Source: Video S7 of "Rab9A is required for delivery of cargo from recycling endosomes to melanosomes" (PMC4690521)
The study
The authors work with cultured immortal mouse melanocytes and ask what the small GTPase Rab9A and related proteins (Rab38, Rab32, VARP, the BLOC-3 complex) do in membrane traffic between recycling endosomes and melanosomes, the pigment organelles. They use shRNA knockdown and melanocytes from mutant mice.

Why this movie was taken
It is one of a set of live movies of the same marker in control, knockdown and mutant melanocytes. Here wild-type (melan-Ink4a) cells were transduced with a retrovirus carrying shRNA sh-1 against VARP, a protein that binds Rab38/32, then transiently transfected with GFP-STX13. STX13 is a membrane-fusion (SNARE) protein used here to mark recycling endosomes (green). Melanosomes are not shown in a separate channel. Single panel, widefield fluorescence, 37°C, imaged 48 h after transfection. The white box marks a region, probably the one enlarged in the paper's figure. The methods say streams were captured over 3-5 min; the frame interval and scale are not given, and no clock is printed.

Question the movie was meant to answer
What are the shape, size, distribution and movement of GFP-STX13 structures in a VARP-knockdown melanocyte?

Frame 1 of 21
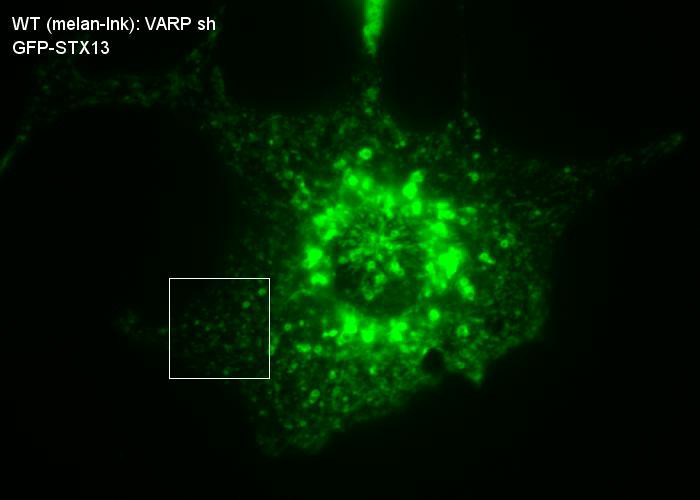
A melanocyte builds melanosomes by sending them pigment enzymes and transporters from recycling endosomes. In other work, BLOC-1 and the kinesin KIF13A help draw these endosomes into tubules along microtubules; Rab38 and Rab32, activated by BLOC-3, then act in delivery to melanosomes. VARP binds Rab38/32 and the SNARE VAMP7, so it could link carrier identity to fusion. STX13, itself a SNARE, normally cycles through this route. The movie tests whether the endosomal network keeps its form and motion when VARP is depleted.

In this cell the GFP-STX13 compartment is mostly concentrated around the nucleus, in swollen-looking clusters encircling a dimmer nuclear area. Over that area, fine short elements converge on one spot, probably endosomes gathered on microtubules near the centrosome above or below the nucleus. Farther out, STX13 labels many small puncta and some ring-shaped profiles, which suggest membrane around an unlabelled lumen: enlarged endosomes, or possibly melanosomes that received STX13, which cannot be told apart without a melanosome marker. The boxed periphery holds scattered puncta and no obvious long tubules. Endosomes therefore still reach the cell edge, but one frame cannot show whether they move, and GFP-STX13 overexpression could itself enlarge the clusters. Attributing any of this to VARP loss needs the control movie.

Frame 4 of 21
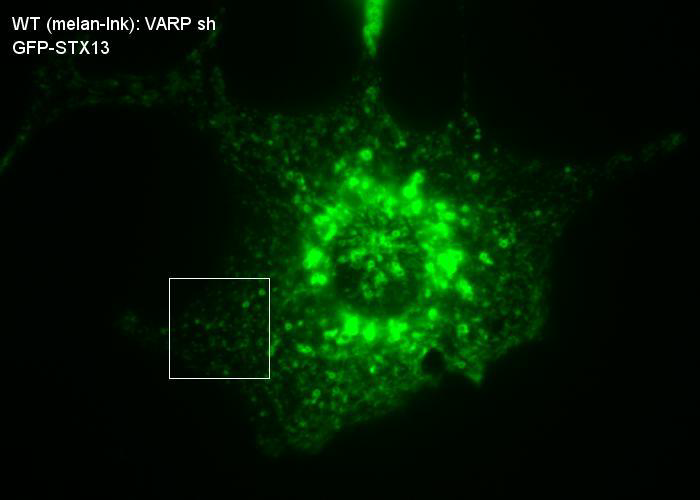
The STX13 compartment behaves as two populations. The large perinuclear clusters, and the bigger ring-shaped profiles just outside them, keep their places and nearly their shapes, so they are probably tethered, crowded or simply too bulky to be hauled far. The small puncta are mixed: in the boxed periphery about three quarters of them are still at the same spots as at the start, while in the lower cytoplasm only about half to two thirds are. This fits light carriers that alternate between pausing and short microtubule-driven or diffusive moves. Without a frame interval or scale, their speed stays open.

The fine elements converging over the nucleus keep their radial pattern, supporting a stable microtubule-organised array. In the boxed periphery, puncta and a few small rings persist without any long tubule extending. More rings resolve below the nucleus, but a slight focus change could reveal them, so I would not infer new swelling. VARP-depleted endosomes are thus not globally frozen.

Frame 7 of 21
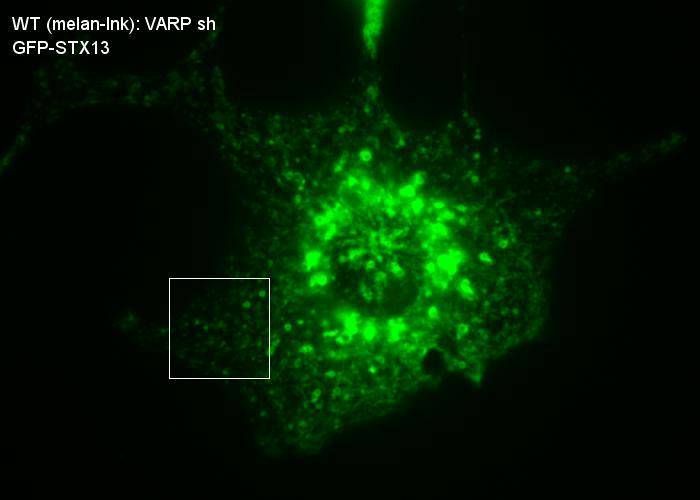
The STX13 compartment holds a steady overall layout while its smaller members keep shuffling. Over the nucleus, the short elements and small rings change their exact outlines and spacing, yet the array still converges on the same spot. The organising centre, probably centrosomal microtubules, therefore looks stable while the endosomes around it jostle locally, with no net outward or inward shift. The bulky perinuclear clusters stay put, and so do several individual rings just outside them, including a short arc of small rings. This supports tethering or crowding, and I see no clear fusion or fission between them.

In the lower part of the cell, fine short linear or curved profiles lie among the puncta. These could be short recycling tubules, but closely spaced vesicles or movement during the exposure would look similar, and a small focus shift may also reveal them. The boxed edge remains mostly punctate, so VARP-depleted endosomes are still distributed there, but nothing yet shows delivery to melanosomes.

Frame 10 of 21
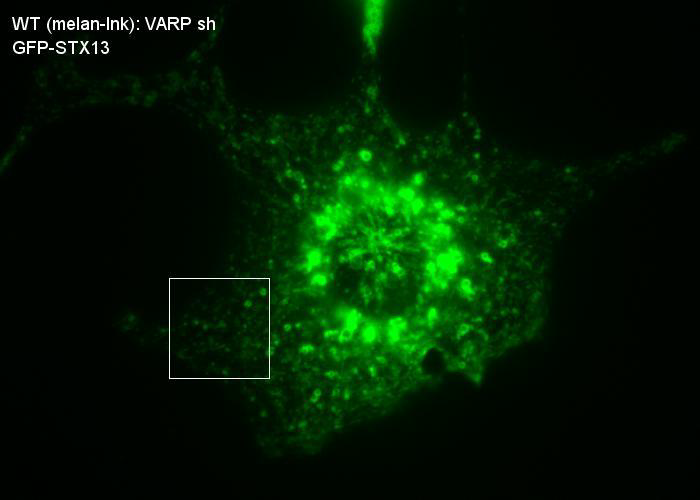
The STX13 endosomes nearest the presumed centrosome now look like an aster: slender, straight elements radiate from the convergence point over the nucleus, somewhat more distinctly than before. This strengthens the idea that they are short recycling tubules, or rows of vesicles, lying along microtubules. The spokes sharpen progressively while the surrounding clusters hold position, so the endosomes may be aligning better or may simply be coming into better focus; I would not call it tubule growth.

Next to the lower perinuclear clusters, a ring with a short arm alongside it persists, so this is a lasting shape or a stable contact rather than a passing carrier. Near the notch in the lower cell edge, a compact ring is drawn out obliquely: its lumen narrows and a lobe on its side becomes continuous with its rim, while a separate curved profile lies beside it. The ring itself remains, so it has deformed or a neighbour has pressed against it; fusion is not shown. The boxed periphery still holds puncta, some shifting and most staying near their places, without long tubules, so linear organisation is clearest near the cell centre.

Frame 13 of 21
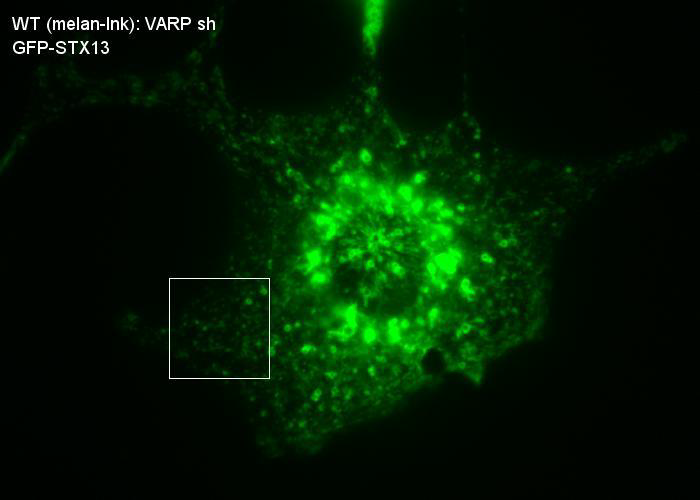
The STX13 endosomes around the presumed centrosome rearrange without losing their common centre. Their radial alignment weakens by roughly a third as some spokes shorten into rods and puncta, yet the elements still point inward. At the convergence point itself, STX13 membrane now more clearly encloses a small dim core. Endosomes packed around a centrosome would look like this, although one ring-shaped endosome lying there would too. All this fits a stable microtubule array carrying short-lived endosomal alignments. A slight focus change could also shorten the spokes, so this is not evidence of tubule fission.

Some larger compartments do change. In the lower perinuclear group, a small rounded body that had been part of a bulky cluster resolves as a separate neighbour, and the ring beside that group has shifted slightly toward the nucleus while its arm dims and lies closer against its rim. Near the notch in the lower edge, the stretched ring reopens its lumen but keeps the lobe at its side, so its deformation is only partly reversed. These are slow changes of contact or shape; separation of joined membranes is possible but unproven. Some puncta in the boxed periphery keep rearranging, still without a clear long tubule or net redistribution.

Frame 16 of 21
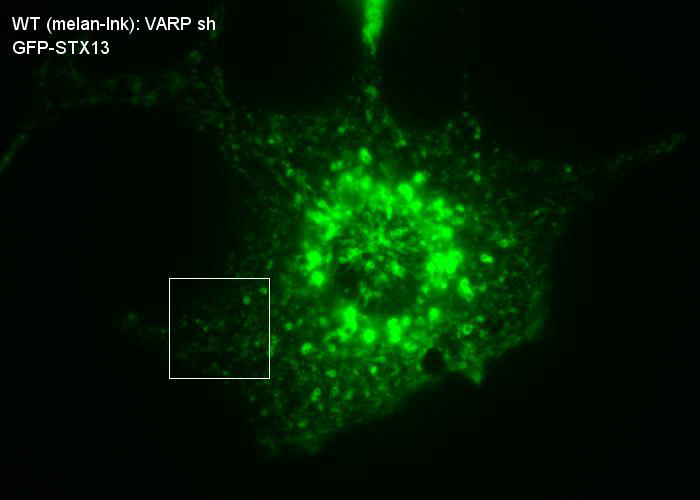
The clearest remodelling is now at the ring beside the lower perinuclear clusters. Its short, thick side arm has drawn out into a thin, curved strand reaching away from the nucleus, while the ring keeps its lumen. This fits a recycling endosome extending a narrow tubule, perhaps pulled along a microtubule by a motor, although a row of small vesicles would look alike. Near the notch, the lobe that had been attached to the ring is now set apart from it by a dim gap, so the contact there has loosened or the lobe has pinched off; the movie cannot say which.

The endosomes around the presumed centrosome keep shifting around the same centre and are, if anything, slightly more radially aligned than before, which again supports a lasting microtubule array. Over the lower nuclear area, a small branched profile persists and changes shape, so it may be a short tubule or several touching vesicles. The largest perinuclear clump becomes visibly lobed, as expected if it is many endosomes packed together. In the upper perinuclear cluster, a rounded dim area bordered by STX13 has been there since the start with unchanged contrast, so it is a stable gap or large lumen and not new swelling. In the boxed periphery, two small rings near the inner corner stay close to their places while many fainter puncta rearrange, so mobility differs between neighbouring endosomes.

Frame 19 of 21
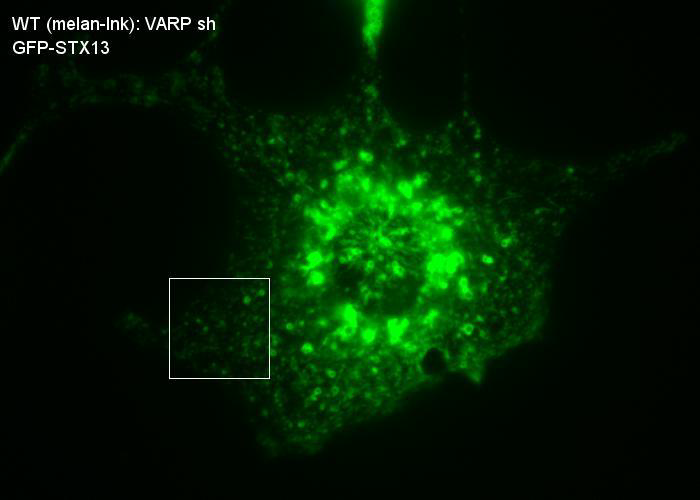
The STX13 endosomes around the presumed centrosome still point at a common centre, but their radial alignment weakens again, while one strand running from the centre toward the upper perinuclear cluster begins to stand out. The array therefore persists while individual endosomes align and scatter on it, although refocusing could contribute. The change is spread evenly over the interval, as expected from many small independent moves and not from one abrupt event.

In the lower perinuclear group, the small body that had separated from a bulky cluster draws against it again, and the two form one V-shaped body. This could be renewed docking or fusion, but overlap looks the same without a lumen or content marker, and the signal there is near its ceiling. A nearby round profile elongates. The ring beside them keeps its lumen, and its thin curved strand persists with a brighter blob toward its far end before becoming fainter. This fits a tubule carrying a vesicle or swelling at its tip. The branched profile over the nucleus becomes shorter but stays forked. Near the notch, the ring is rounded with a clear lumen and its former lobe remains as a separate punctum beside it. In the boxed periphery, the two inner rings stay while fainter puncta rearrange, still without long tubules.

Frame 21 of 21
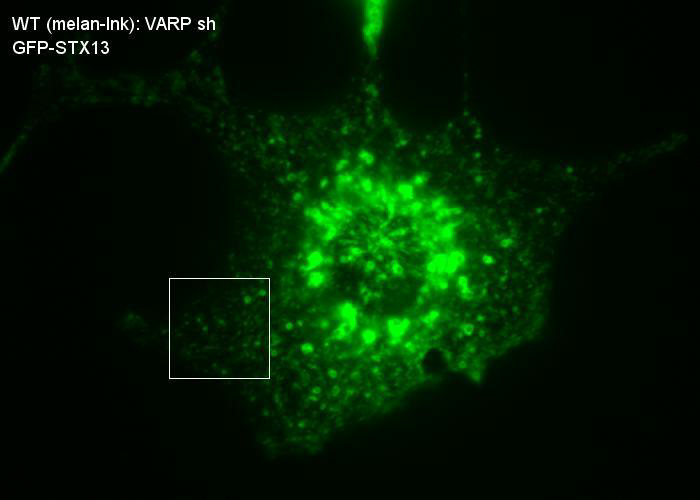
The recycling endosomes end the movie still in local rearrangement on a stable framework. STX13-labelled spokes continue to point at the presumed centrosome, and one curved strand linking it to the upper perinuclear cluster is now more continuous. It is probably a short tubule or a row of vesicles along a microtubule, since it was already partly visible before. The V-shaped body in the lower group keeps its form, so its parts are at least in lasting contact, though fusion remains unproven. The neighbouring ring keeps its dim lumen, but its thin strand breaks up and leaves a small punctum near the former tip. A vesicle may have pinched off, or the connecting part may have left the focal plane. The ring near the notch persists.

In the boxed periphery, the two inner rings and most puncta stay near their places over this short step, with faint short streaks among them and no clear long tubule. This VARP-depleted cell therefore keeps a dispersed, mobile STX13 compartment. Compared with the wild-type cell of the same study, whose pool is mostly one mass beside the nucleus, its pool is split into clumps around the nucleus, but the wild-type cell also has swollen, round endosomes and a mainly punctate edge. One cell of each cannot tie the difference to VARP, and melanosome delivery still needs a melanosome marker.

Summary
Melanocyte recycling endosomes sort pigment cargo and, in other work, send it to melanosomes through tubular carriers. VARP binds Rab38/32 and holds the SNARE VAMP7 in a closed form (PMC4059916), so it could link carriers to fusion. In this VARP-knockdown cell, GFP-STX13 endosomes keep one layout throughout: bulky clusters around the nucleus, rings just outside them, and small puncta out to the cell edge. Only frame numbers give timing, within a stream probably of 3-5 min.

Clusters largely hold their places while some puncta move and others pause. Over the nucleus, short elements converge on a nearly fixed centre, probably the centrosome. Their radial alignment is strongest near frame 10, weaker at 13, slightly stronger at 16 and weaker again by 19-21, so endosomes probably shift along a lasting microtubule array, though focus may contribute. Larger compartments remodel slowly: a small body separates from a lower cluster by frame 13 and rejoins it as a V-shaped body by 19; a ring near the notch loses contact with its side lobe by 16; and the lower ring's thick arm becomes a thin curved strand by 16, which breaks up by 21 while the ring keeps its lumen. None of these proves fusion or fission.

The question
The movie answers partly. STX13 structures are large clusters, rings with a dim lumen, small puncta, and short linear elements mainly over the nucleus. They are concentrated around the nucleus but reach the periphery, where the boxed region shows puncta, two lasting rings and faint short streaks, with no clear long tubule; faint tubules could be missed. Of the boxed puncta, about 80% are near the same spot one frame later, half after six frames and a fifth at the end. The wild-type movie gives similar figures (about 80%, half and 30%), so peripheral motion is not obviously altered, with the caution that the frame intervals are not given. The wild-type cell packs most of its bright pool into one mass beside the nucleus, whereas this pool is split into clumps around it, as it also is in the Rab9A-knockdown cell. Swollen round endosomes occur in the wild-type cell too. Absolute size and speed cannot be given, and one cell per condition cannot assign the difference to VARP. More cells and a second shRNA are needed; melanosome delivery is not shown.

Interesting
1. STX13 endosomes form an aster over the nucleus whose centre stays nearly fixed while its elements rearrange, and around frames 11-13 they enclose a small dim core there. This could be a pericentrosomal recycling pool held by dynein. I am confident of the pattern, moderately of its cause. Co-imaging tubulin and a centrosome marker, then adding nocodazole or a dynein inhibitor, would test it.

2. Neighbouring endosomes differ in mobility: two rings and a few puncta in the boxed periphery last the whole movie within a few pixels of their places, while most fainter puncta do not. The lasting ones may be tethered, too bulky to move, or STX13-bearing melanosomes. I am fairly sure of the difference, not of their identity. TYRP1 or PMEL co-labelling with bright-field imaging and faster tracking would help.

3. A ring beside the lower clusters turns a short arm into a thin strand that then breaks up (frames 13-21). This could be a recycling tubule extending and pinching off a vesicle, so tubules may still form after VARP depletion. I am fairly sure of the shape change and unsure of scission, since a row of vesicles or defocus would look alike. Z-stacks, a lumenal cargo marker and photoactivatable STX13 could separate these.

